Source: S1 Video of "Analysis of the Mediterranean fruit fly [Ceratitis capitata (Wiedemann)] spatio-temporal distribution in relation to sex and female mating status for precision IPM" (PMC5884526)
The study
The authors trapped adult medflies in a peach orchard near Rome over three years, and mapped where and when males, unmated females and mated females were caught. Female mating status was judged by dissecting the spermathecae (sperm storage organs).

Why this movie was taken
It illustrates the dissection method. The female reproductive tract was pulled out in saline, and the spermatheca was isolated, placed in a drop of water on a slide and ruptured by the cover glass, then viewed at 400x. No stain or fluorescent marker is mentioned. The movie shows preparations from several females, so the view may change from one specimen to another. Trapped females were stored at -20°C in saline before dissection; whether those filmed were trapped or laboratory flies is not stated. No frame interval or scale bar is given, and structures are not labelled.

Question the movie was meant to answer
What do the ruptured spermathecae contain, and can sperm be judged present or absent in each preparation?

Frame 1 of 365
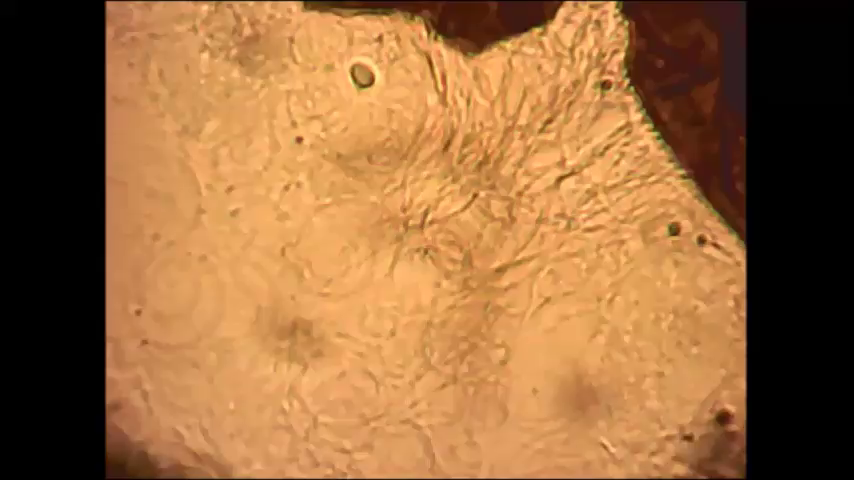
A mated female medfly stores sperm in a pair of spermathecae, cuticle-lined capsules that open through ducts into the front of the vagina. In this species the spermathecae are the long-term stores, and they refill a fertilization chamber where sperm wait for passing eggs (PMC4255777). Secretory cells lie around the capsule in many insects; in Drosophila they are needed to draw sperm in, though not to keep them there (PMC3210755). Stored sperm therefore record past mating, and the cover glass breaks the capsule to expose that record.

Here the organ has already been ruptured. The dark, sharp-edged mass beside the pale material is probably sclerotized capsule wall, and the pale material looks like its spilled contents or torn soft tissue. Fine strands lie in roughly parallel sheaves next to the dark edge and become looser and more tangled farther away, as expected if packed, threadlike insect sperm had spread out of the break. Faint concentric rings beyond them could be coiled threads or out-of-focus particles. The strands favour a mated female, but only provisionally: without stain, contrast comes from refraction and natural pigment, no sperm heads can be resolved, and stretched epithelium or muscle fibres could look similar. The round refractile bodies are probably droplets or small bubbles. One still frame cannot show motility, and if this fly was frozen, stillness would not argue against sperm.

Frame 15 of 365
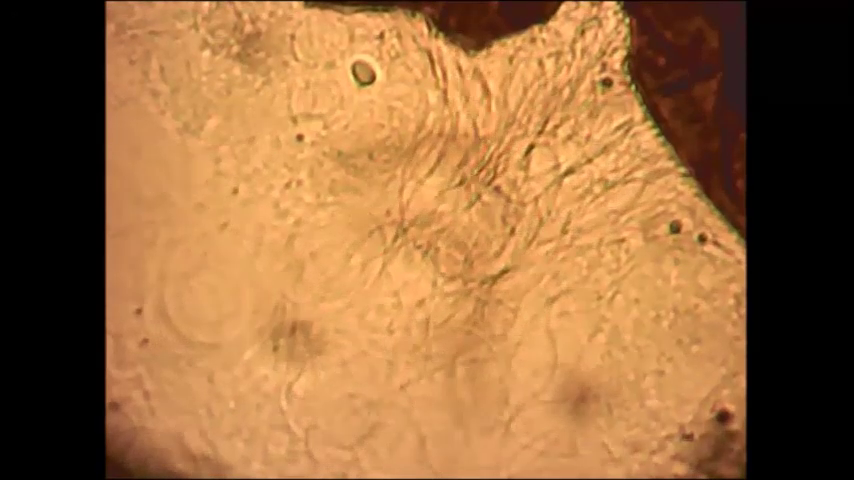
The threadlike contents are moving, which strengthens the reading that they are sperm and that this female had mated. Within the mass the strands bend, cross and regroup: loosely crossing threads beside the capsule gather into curved, nearly parallel bundles, and a small open loop forms among them and persists. Farther out, a faint whorl of thin curved lines changes from broken rings to a spiral and then to an open C, so it is probably one or more freer sperm coiling near the glass rather than an inert particle. The round bodies and nearby debris keep almost the same appearance and barely shift, so drift of the whole preparation cannot explain this. Torn epithelium or muscle, which I had left open, now looks less likely, since it should not rearrange strand by strand.

The likely cause is flagellar beating, driven by dynein sliding axonemal microtubules; crowded tails would push on their neighbours and align into shared waves. Local flow from the ruptured capsule could still add to the movement, and the slide starting to move probably blurs the outer threads at the very end. No single sperm can be followed from head to tail. If the beating is real, this specimen was probably fresh, because sperm would be unlikely to stay motile after storage at -20°C in saline.

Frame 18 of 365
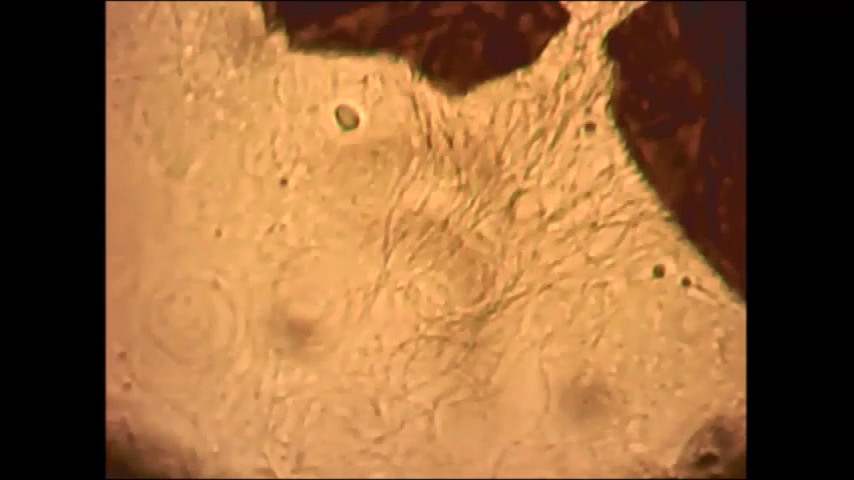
The threads continue up into a narrow gap between two dark pieces of the probable capsule wall, so this gap is probably part of the break through which the stored contents came out. They run nearly parallel inside the gap and fan out below it, as expected of long sperm tails freed from tight packing. No bulk outflow is visible, however.

Most of the displacement is the slide being moved: capsule edges, round bodies and the small loop all shift together. Relative to those landmarks, threads beside the loop still change, from longer aligned strands to a more crossed mesh. The round bodies near the capsule keep their spacing, which weakens the idea that local flow does the rearranging, unless they are stuck to the glass. Flagellar bending remains the better guess, but blur and refocusing could have revealed different threads, so this interval adds only modestly to the evidence for motility. The sperm-present reading stands.

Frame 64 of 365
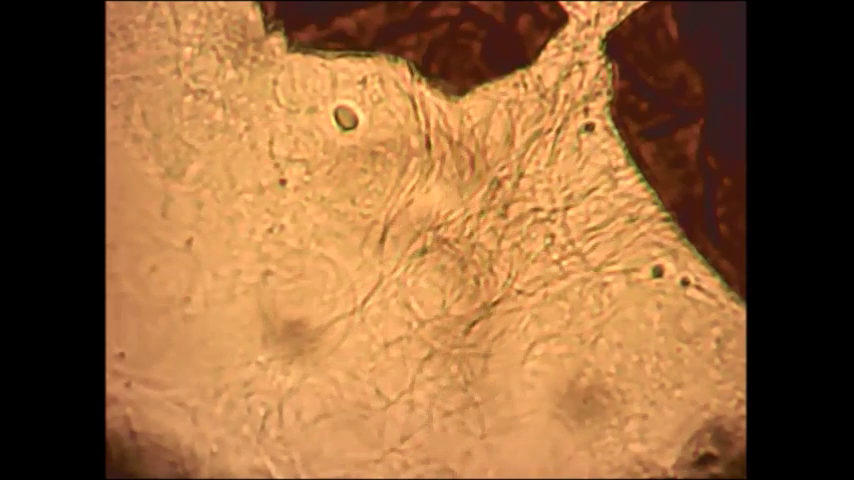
The stored sperm are very probably alive and beating, because the slide is now nearly still and the threads keep rearranging anyway. Capsule edges and round bodies hold their places apart from one slight jog, yet the small loop among the threads opens out and is lost as its neighbours draw into longer aligned strands, which then give way to a finer, crossed mesh. The mass loses about half of its pattern within eight frames, while still debris beside it hardly changes. The capsule edge sharpens early and then stays about equally crisp, so refocusing cannot explain the later changes. Steady round bodies also argue against bulk flow, though they may be stuck to the glass.

The threads packed in the narrow gap between the capsule pieces change far less than those outside, probably because crowding there leaves tails little room to bend. Farther out, whorls of thin curved lines behave in the opposite way. One passes through a spiral with an off-centre hook, closes into concentric rings, and then opens into two overlapping loops and separate arcs. Out-of-focus particles would not do this, so these are probably freer sperm coiling and circling near the glass; in other sperm, an asymmetric planar beat gives a circular path (PMC8249298). The mass does not visibly disperse, and no single sperm can be followed.

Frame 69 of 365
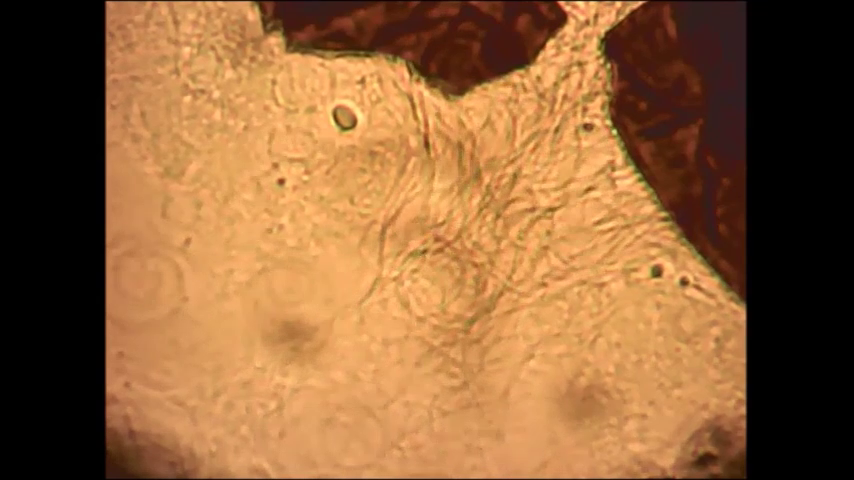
The stored sperm near the break keep shifting within a mass that stays in place. The finer, crossed mesh seen in the last interval is replaced, over several small steps, by longer, smoother strands that curve together toward the gap between the capsule pieces. This reversal from tangled to aligned fits beating tails that repeatedly fall in and out of register with crowded neighbours, while the round bodies hardly move, so bulk flow is again not needed to explain it.

The evidence is weaker in the last two frames. Threads farther out fade together, including the far part of a long strand reaching away from the mass, and the mesh loses fine detail, while the capsule edge stays about as crisp. That pattern fits a slight focus change better than sperm withdrawing, and blurring may have smoothed part of the mesh nearer the capsule. One outer whorl becomes clearer as the threads fade, so its sperm probably lie at a slightly different depth, nearer a glass surface. The sperm-present reading is unchanged.

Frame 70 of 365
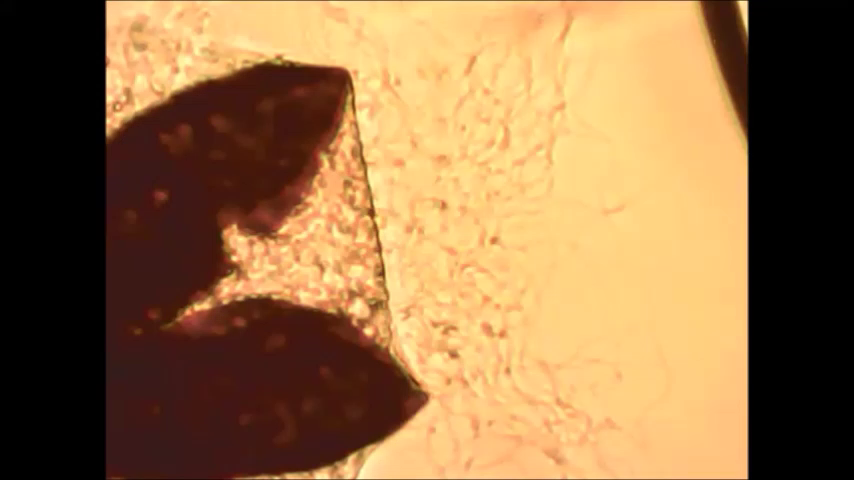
This is a new field, probably another female's ruptured spermatheca, so the motility seen earlier cannot be carried over to it. The change is a cut, not something the sperm did. Two dark, pointed lobes, probably torn sclerotized capsule wall, part around a cleft packed with coarse, granular material. A thin, sharp line joins their tips; it may be a remaining wall edge or a fluid boundary.

Beyond that line the material thins into a loose mesh, and fine, curved threads extend singly from its margin into clear water. Their length and separateness suit insect sperm tails escaping the break, better than sheets of epithelium or muscle would. This female had therefore probably mated. The granules are less certain: they may be tightly coiled sperm seen in cross-view, gland-cell debris or secretion. One frame cannot show whether these threads beat, and no heads are resolved.

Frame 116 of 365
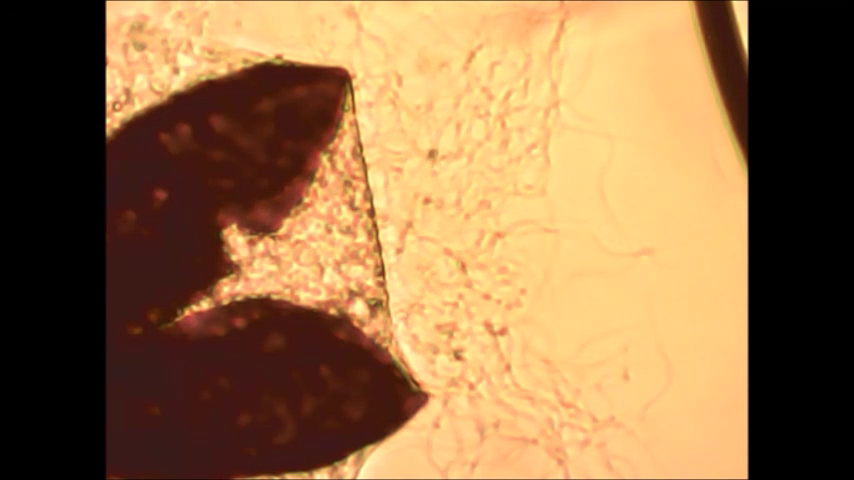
Single threads now show clearly in the water beyond the mesh, which strengthens the reading that this female stored sperm. A long, fine thread anchored at the mesh margin first crosses others in a loop, then opens into a smooth S-curve that holds its shape. Such a thin, flexible thread fits a sperm tail better than a muscle fibre. Some of its emergence may be image detail recovering after the cut.

Motility is less certain. A thicker point where threads meet slides along the mesh margin and also outward from it, then slows almost to a stop before the end, while the capsule lobes and margin attachments stay put, so this is not slide movement. Beating or straightening tails could be pulling it, but it shows no clear travelling wave. The dark boundary beyond, probably a bubble or drop edge, creeps inward at a steady pace throughout. The point moves partly toward that edge and stops while the edge keeps advancing, so a simple push from the edge does not explain it, though flow running along the edge might contribute. It may be an overlap or snagged debris rather than a sperm head.

The granular material in the cleft barely rearranges and stays behind its line, so it is either tightly confined or not beating sperm.

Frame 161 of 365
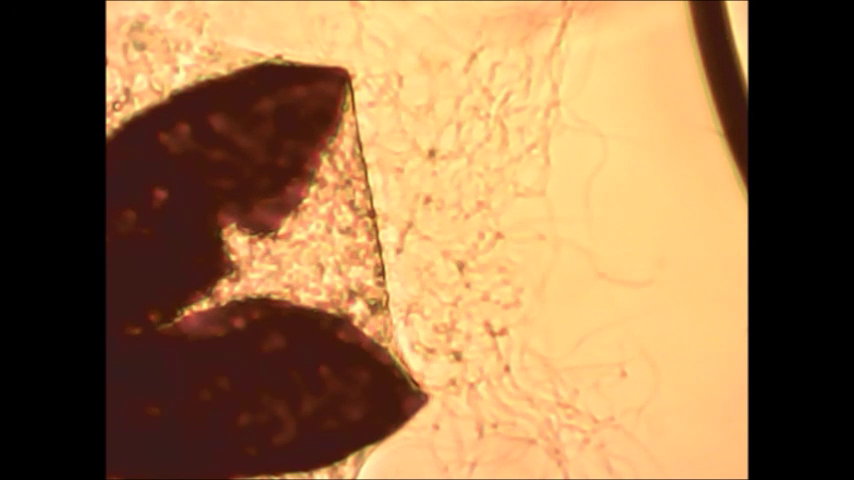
The freed threads bend further in the water while staying attached to the mesh, so they still look like long, flexible sperm tails, and this female probably mated. The thicker point where threads met lingers almost in place for most of the first half of the interval, then gives way within about three frames to a smooth, down-bowed segment with a faint spot near its outer end. That makes a crossing of threads, perhaps partly defocused, more likely than the sperm head or snagged debris I had left open.

Beating remains unproven. In the same few frames the S-shaped thread bows deeper and shifts back toward the mesh, so the free threads switch shape almost together, and afterwards change only a little. The probable bubble edge creeps inward at the same slow pace before, during and after, so its advance alone does not account for so quick a switch. A sudden release of tangled tails or brief flagellar bending could, but the image loses detail at that moment, and compression may have held the faint threads still beforehand and then let them jump. No wave travels along any thread. The mesh and granular material in the cleft barely rearrange, so this preparation gives better evidence of sperm presence than of motility.

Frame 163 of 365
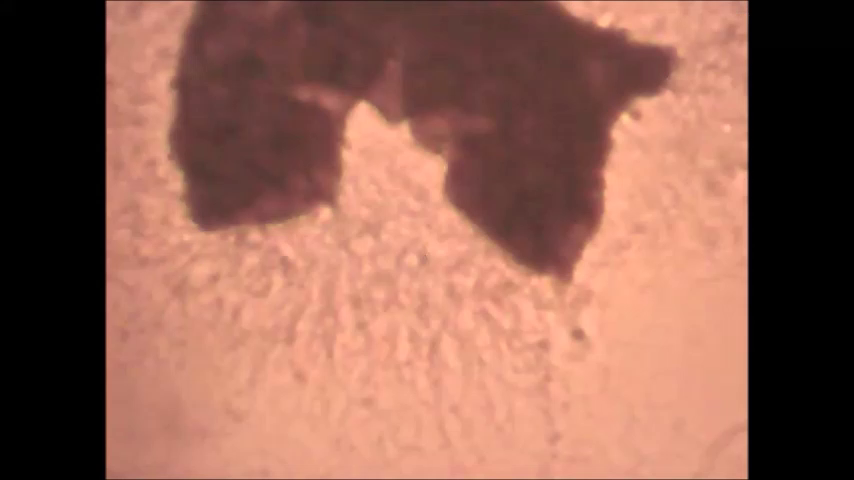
This is a third field, probably another female's ruptured spermatheca, so the thread evidence from the last specimen does not carry over. The dark, jagged mass is probably sclerotized capsule wall that has split into two lobes, and pale contents fill the notch between them and fan out beyond it. Pressure from the cover glass on a stiff, brittle capsule would crack it and squeeze the contents out in this way.

The material is granular and slightly curled near the wall and becomes streaky farther out, with many streaks running roughly away from the break. That fits bundled sperm tails drawn out as they spilled, so this female may well have mated. The case is weaker than in the last field, because soft focus hides any single thread, and gland-cell debris or secretion smeared by the outflow could look alike. Fainter granular material also borders the outer sides of the capsule and may be torn gland tissue. Motility cannot be judged yet.

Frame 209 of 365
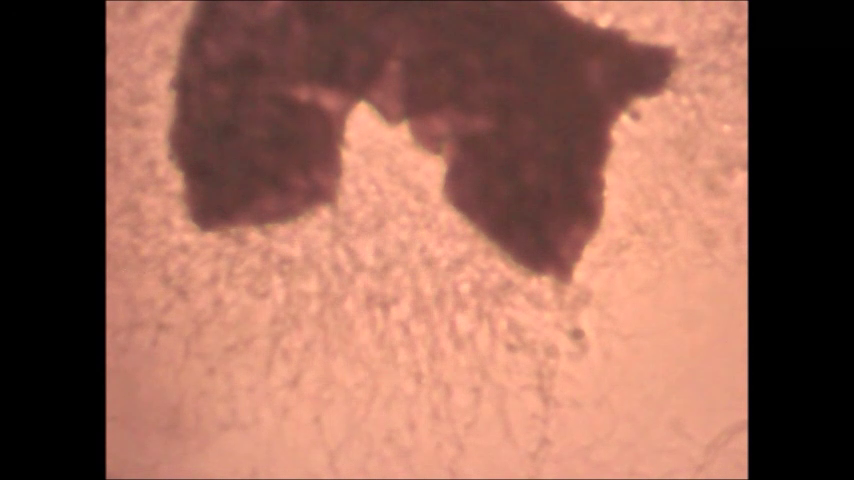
The spilled contents keep rearranging while the capsule stays put, so this female's spermatheca probably holds living, beating sperm. Dark streaks in the fan form, fork and vanish: longer, nearly parallel strands midway through the interval give way to a shorter, crossed mesh. On top of this turnover the pattern runs mainly one way, in small steps from the break outward. Yet the outer fringe does not advance, the capsule lobes and the dark body near one tip hold their places, and the granular contents up in the notch stay fixed, so material is not streaming out of the capsule. Bending waves passing outward along anchored, crowded tails are the likelier cause, although no single tail can be followed through a beat. Granular material beside the capsule hardly changes, so compression flicker explains little of this.

Fine, curved threads now stand out singly along the outer fringe, as sperm tails would where the mass thins. That makes the gland debris or secretion I had left open less likely as the main content of the fan, but the still granules in the notch remain unidentified. Some of the added fineness is image detail recovering after the cut, so the threads need not have newly emerged. I favour sperm present, and therefore a mated female.

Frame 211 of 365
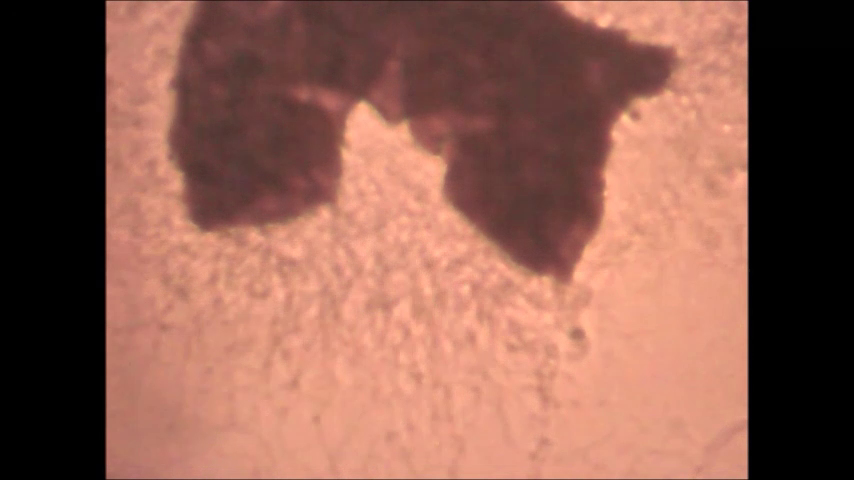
The spilled sperm mass shows no clear change of state here. The probable capsule lobes, the dark body near one tip and the beaded strand below it all stay in place, and the fan neither spreads nor withdraws. The apparent stillness at the start says nothing about the sperm, because each image in this field is shown twice and the first two are the same picture. At the next image the whole field, including the empty water, darkens slightly and the single threads along the fringe grow fainter together.

Beating tails should change locally and at different moments, so this shared step is better read as a change in illumination or image coding. Beneath it, the fan's strands alter by only slightly more than in any ordinary step, and the coarser pattern survives, including a dark patch midway down the fan. This interval therefore adds little for or against motility. It does not weaken the earlier evidence, which came from steady, local turnover beside material that stayed still. Sperm presence is still favoured, because thin threads remain faintly visible along the outer fringe.

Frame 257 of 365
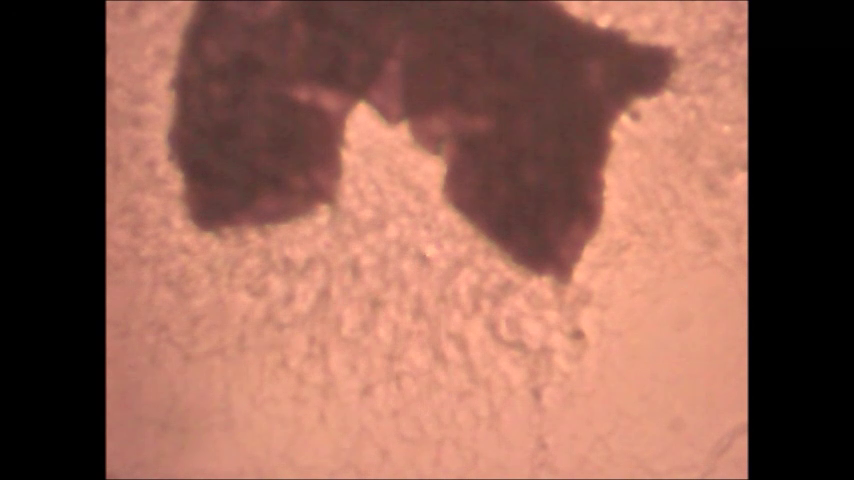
The stored sperm are probably alive, because the mass changes in different ways at different places and moments. In the middle of the fan, the strands draw into long, nearly parallel streaks pointing away from the break, then shorten and lose that order, leaving a crossed, granular mesh. Near the tip of one capsule lobe, a long, wavy strand then becomes distinct, thickens and curls into a loop beside the small dark body. Throughout, successive dark and light crests in the mid-fan travel outward from the break and are replaced by new ones behind, while the fringe, the capsule lobes and the granules in the notch stay where they are.

Moving crests over a mass that does not advance fit bending waves running along anchored tails, in and out of register with their neighbours, better than outflow, which should draw on the still contents of the notch. A compression refresh cannot produce a lasting, one-way sequence either. The curling strand is probably a bundle of tails rather than one sperm. Weak local flow could still help coil it, since the beaded strand below also changes slightly. The wave is seen only in the crowded pattern, not along one identified tail, and the outer threads remain faint. Sperm presence, and so a mated female, is better supported.

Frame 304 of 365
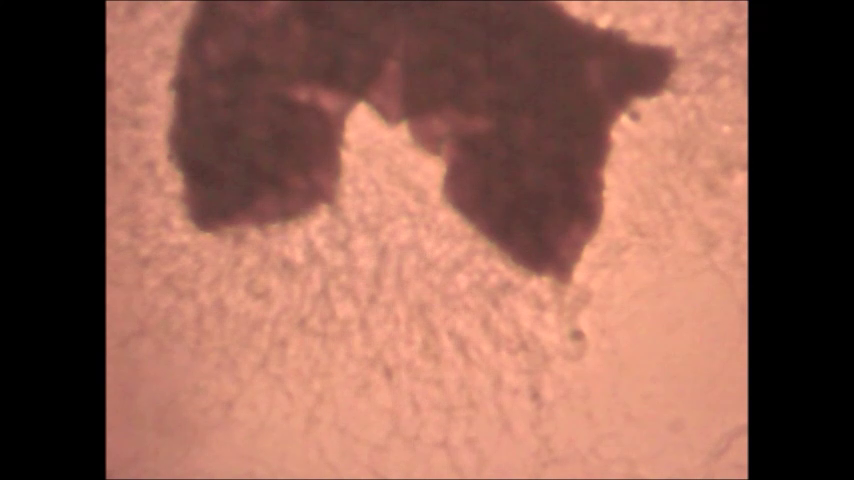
The sperm mass keeps turning over without leaving the break, which suggests that this female's stored sperm were alive and still using ATP to beat their tails. Below the shorter capsule lobe, a curled bundle sharpens into a C-shaped arc, then disappears as longer streaks, roughly parallel and pointing away from the break, take over the middle of the fan. These give way to a more branched mesh, and by the end part of the fan is streaky again. While this order comes and goes, the pattern still travels outward from the break. Outflow would also run one way, but it should empty the notch or push the fringe forward, and neither happens, so waves along anchored tails remain the better guess.

The loop near the other lobe's tip also unwinds, leaving only a small faint curl around the dark body, so lasting coiling by local flow, which I had left open, looks less likely. Fine threads beyond the fringe are clearer at the end, probably tails shifting in and out of focus rather than new spillage. Single beats remain unresolved, but sperm presence is well supported.

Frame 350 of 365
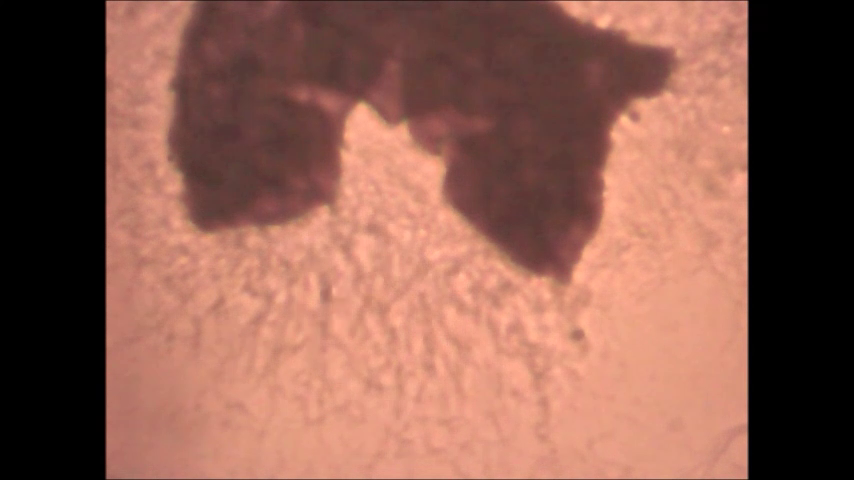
The sperm freed from this female's spermatheca continue to rearrange in place, with no clear sign that their activity is running down. Streaks in the middle of the fan break into a finer, granular mesh, then gather into longer, wavy strands slanting away from the break, and these give way to a forked pattern. Crests in the pattern still travel outward from the break at about the same pace as before, while the capsule lobes and the granules in the notch never move.

A short dark rod within the fan adds to the case that waves, not material, are moving outward: it holds nearly the same place for the first half of the interval while strands around it change, then lengthens slightly and vanishes. It could be debris leaving focus or a brief overlap of tails, and nothing identifies it as a sperm head. A similar dark spot later appears nearer the shorter lobe.

The beaded strand near the other lobe becomes longer and more continuous, probably a bundle of tails coming into focus, while the curl around the dark body fades. Fine threads at the fringe also fade. Sperm present, probably motile, remains the best reading.

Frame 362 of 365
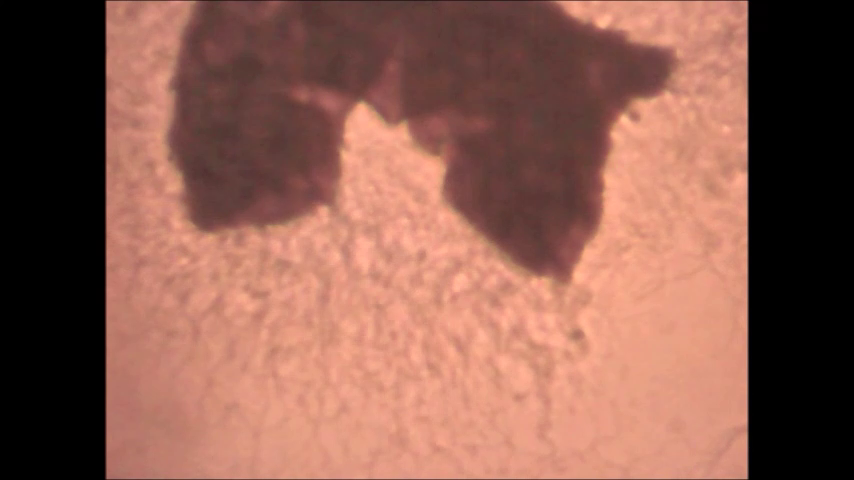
The spilled sperm are still rearranging in place, so this female's sample ends as probably motile as it began. In the middle of the fan, strands first hold a nearly parallel, streaky order pointing away from the break, then lose it to a shorter, finer mesh, and the pattern still shifts outward in small steps while the capsule lobes, the beaded strand and the granules in the notch keep their places. The dark spot near the shorter lobe fades early without travelling outward, so it was more likely a brief overlap of tails or debris leaving focus than a sperm head.

Fine, curved threads become clearer again along the fringe and beyond the outer side of the longer lobe. Their earlier fading was therefore probably loss of focus or image detail rather than loss of sperm. The threads beside that lobe are probably stray sperm tails, but the outer granular material next to them stays almost unchanged, unlike the fan, so it is better read as torn gland tissue or other inactive debris than as beating sperm. Sperm presence, and so a mated female, is well supported; individual flagellar beats remain unresolved.

